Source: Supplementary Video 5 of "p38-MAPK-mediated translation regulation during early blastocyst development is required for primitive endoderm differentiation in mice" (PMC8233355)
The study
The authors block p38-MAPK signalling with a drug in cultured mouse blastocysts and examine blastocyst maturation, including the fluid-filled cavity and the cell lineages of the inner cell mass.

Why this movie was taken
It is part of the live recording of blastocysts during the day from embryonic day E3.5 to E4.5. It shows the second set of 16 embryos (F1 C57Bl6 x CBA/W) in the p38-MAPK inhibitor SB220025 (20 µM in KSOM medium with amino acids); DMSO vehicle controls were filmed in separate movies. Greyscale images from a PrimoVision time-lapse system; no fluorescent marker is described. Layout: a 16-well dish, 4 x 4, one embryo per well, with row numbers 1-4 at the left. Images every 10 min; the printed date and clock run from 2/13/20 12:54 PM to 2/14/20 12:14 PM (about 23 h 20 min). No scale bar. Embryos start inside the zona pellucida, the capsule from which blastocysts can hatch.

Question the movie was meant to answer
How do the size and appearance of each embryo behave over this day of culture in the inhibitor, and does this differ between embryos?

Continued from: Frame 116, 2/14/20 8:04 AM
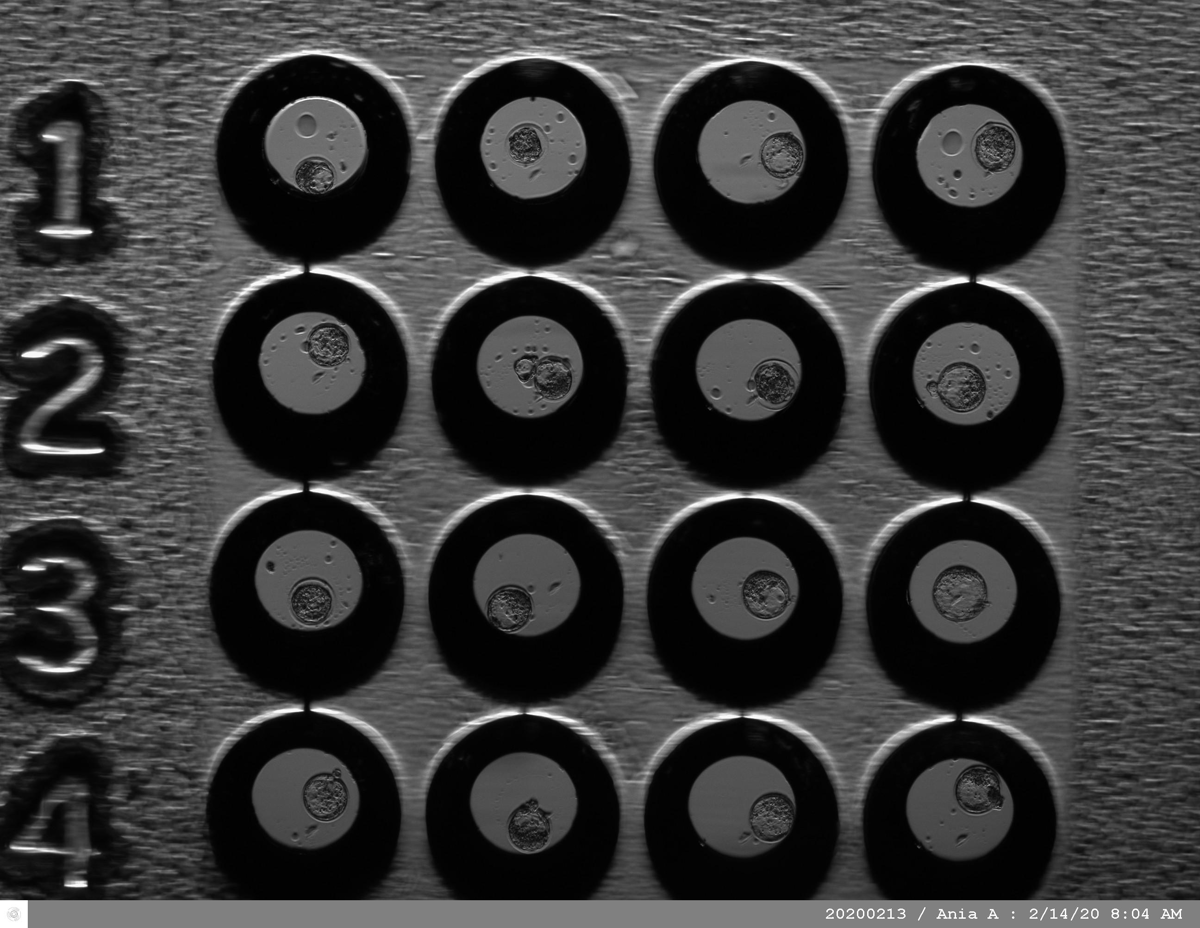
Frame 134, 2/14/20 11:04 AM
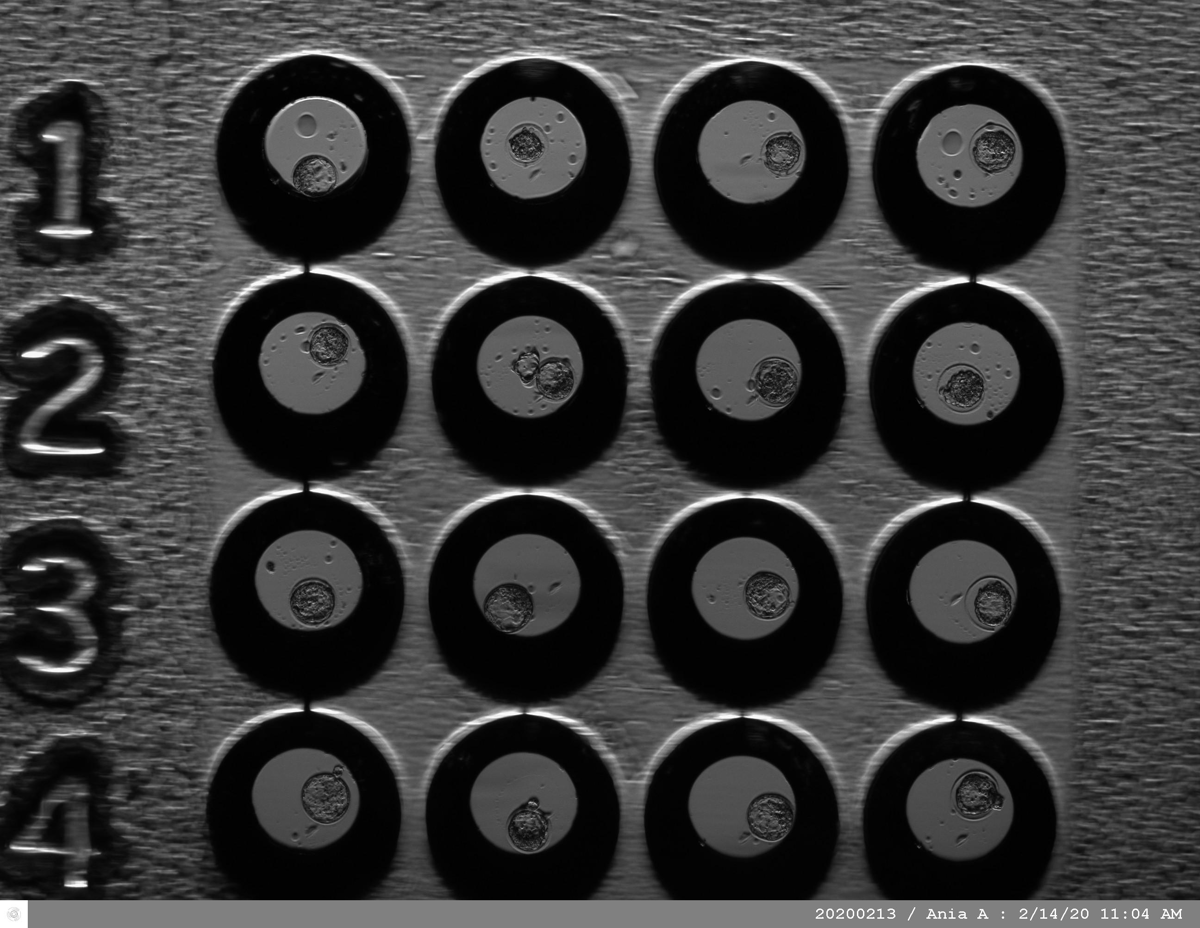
Blastocysts in SB220025 still build pressure and then lose it abruptly, and the last embryo in row 3 shows this best. It bulges on one side by 8:24 AM, drifts to its well wall by 9:34 AM and is about its largest at 10:34, then is a compact mass in a wide gap by 10:44. Its zona rounds up and seems to recoil slightly, as expected if cavity pressure had been stretching it. The last embryos in rows 2 and 4 collapse in the same 10 minutes. The external bead on row 2's last embryo shrinks and is pulled in against the zona, so the hernia probably drained or withdrew with the main cavity. Row 2's first collapses by 8:54 AM and has largely refilled by 11:04. The third in row 1 contracts between 9:34 and 9:54, and row 3's third draws back slightly by 10:04.

Row 2's third embryo regains volume over these hours and nearly fills its zona, so its long contraction was reversible. Row 1's first, row 3's second and row 4's first also enlarge, whereas row 1's second remains shrunken. The trophectoderm can therefore pump even late in inhibition, while retention of fluid varies between embryos. None has fully hatched.

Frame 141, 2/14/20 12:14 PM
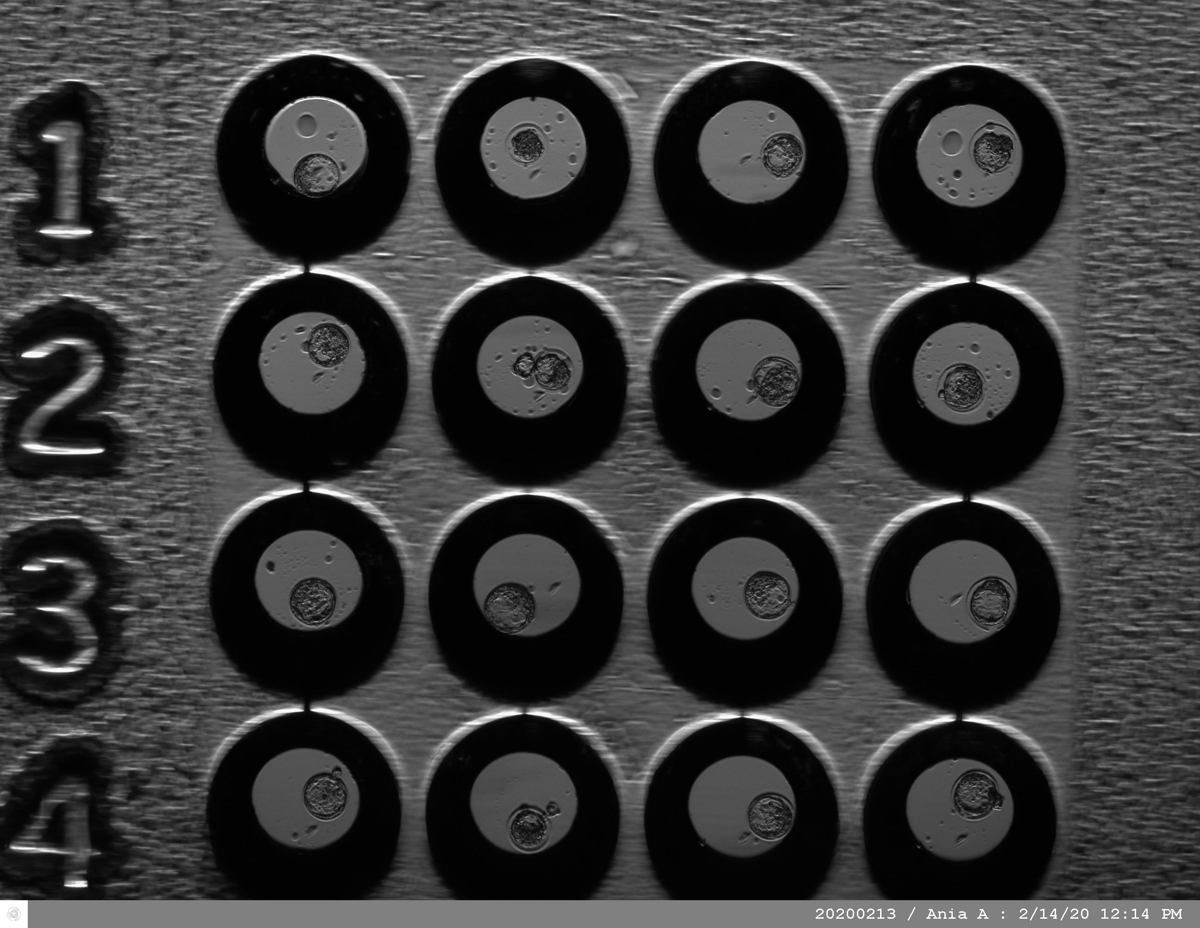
The blastocysts end the day still cycling out of step between leakage and refilling. Row 3's last embryo regains part of its volume within about 90 minutes of its collapse, and the last in row 2 and the third in row 1 also enlarge, so their trophectoderm has probably resealed and resumed net pumping. Row 1's first embryo keeps expanding and ends with a broad, clear cavity. Others lose fluid: row 4's first draws back from its zona by 11:34 AM, losing its recent gain, row 1's last contracts further between 11:44 and 11:54 AM, and row 4's second ends small and dense. Row 2's second looks retracted beside a smaller vesicle, which fits fluid loss from both parts.

Row 1's second embryo stays small and dense more than six hours after its last collapse, so lasting epithelial damage is possible. A lobe outside row 4's second embryo moves away from the zona late in the interval; extruded cells or fragments that have rolled or detached are likelier than hatching.

Over the day in SB220025, most embryos could still refill, but few held their expansion and none fully hatched. Vehicle controls are needed to show whether p38-MAPK inhibition causes this.

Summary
A blastocyst's trophectoderm pumps ions inward, water follows, and tight junctions hold the fluid; in mouse embryos generally, pressure then stretches the zona toward hatching. In SB220025, pumping continued but retention often failed. Filling was visible early: within two hours row 3's last embryo was about 11% wider, row 2's last about 7% wider, and row 4's last had refilled its zona. Row 1's second embryo collapsed by 3:14 PM and row 2's third by 4:04 PM, each within about 20 minutes, as expected for a sudden leak. Row 2's third nearly filled its zona again by 8:04 PM, expanded well beyond its starting size by 2:04 AM, collapsed to a compact mass by 5:44 AM and later refilled. The rest cycled out of step: by eye, every embryo drew back from its zona at least once and most did so several times. The last embryos of rows 2, 3 and 4 all collapsed between 10:34 and 10:44 AM. At 12:14 PM some were expanded and others compact. None had fully hatched.

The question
The movie answers the question well for size and only partly for the drug. Embryo volume fluctuates and differs between embryos. At 2:04 AM row 2's third embryo is strongly expanded while row 4's second is dense inside a gap. At 12:14 PM row 1's first and row 3's second and third are larger than at the start, whereas row 1's second is small and dense, and row 1's last has drawn back inside an enlarged zona. In the study's two vehicle movies, embryos also collapse and refill, so collapse itself is not drug-specific. The controls nevertheless end better expanded: few or none stand in a wide gap at the same time point, and about 23 of 32 carry a clear external lobe or vesicle, against about 4 of 16 here. Median outer diameter rose about 18% in each control movie and about 14% here. These are modest differences between dishes filmed on different days. They agree with earlier work in which SB220025 reduced expansion and hatching and made tight junctions leakier (PMC3617173). Rolling and low resolution hide cavities, and lineages are unlabelled.

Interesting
Refilling varies widely between embryos at one dose. Row 2's first had largely refilled about two hours after a deep collapse; row 1's second took hours after its first collapse and stayed dense for over six hours after its last. This difference is clear, but its cause is not: junction damage, weak pumping or cell death could explain it. PMC3617173 reports both raised dextran entry and more apoptosis in SB220025. Tracking volume alongside dextran entry, Na+/K+-ATPase staining and a death dye would separate them.

The zona may keep part of its stretch. Zonae around row 1's last and row 3's last embryos look wider at the end than at the start, although row 3's recoiled slightly. Lasting deformation could lower the resistance to later expansion; I am moderately sure. Measuring zona diameter and thickness through collapse cycles would test this.

External vesicles behave in two ways. The one beside row 2's second embryo began as a pointed process by 1:54 PM, rounded up by 2:54 PM, and later inflated over hours and deflated within about 10 minutes, at least twice while the embryo kept its outline. The one on row 2's last embryo shrank when that embryo collapsed. Both are probably herniated trophectoderm, the first perhaps sealed off and pumping on its own, the second sharing the main cavity's fluid; collapse of the part outside the zona is also described in hatching mouse blastocysts (PMC5383253). Membrane labelling and dye injected into the cavity would show which connect.

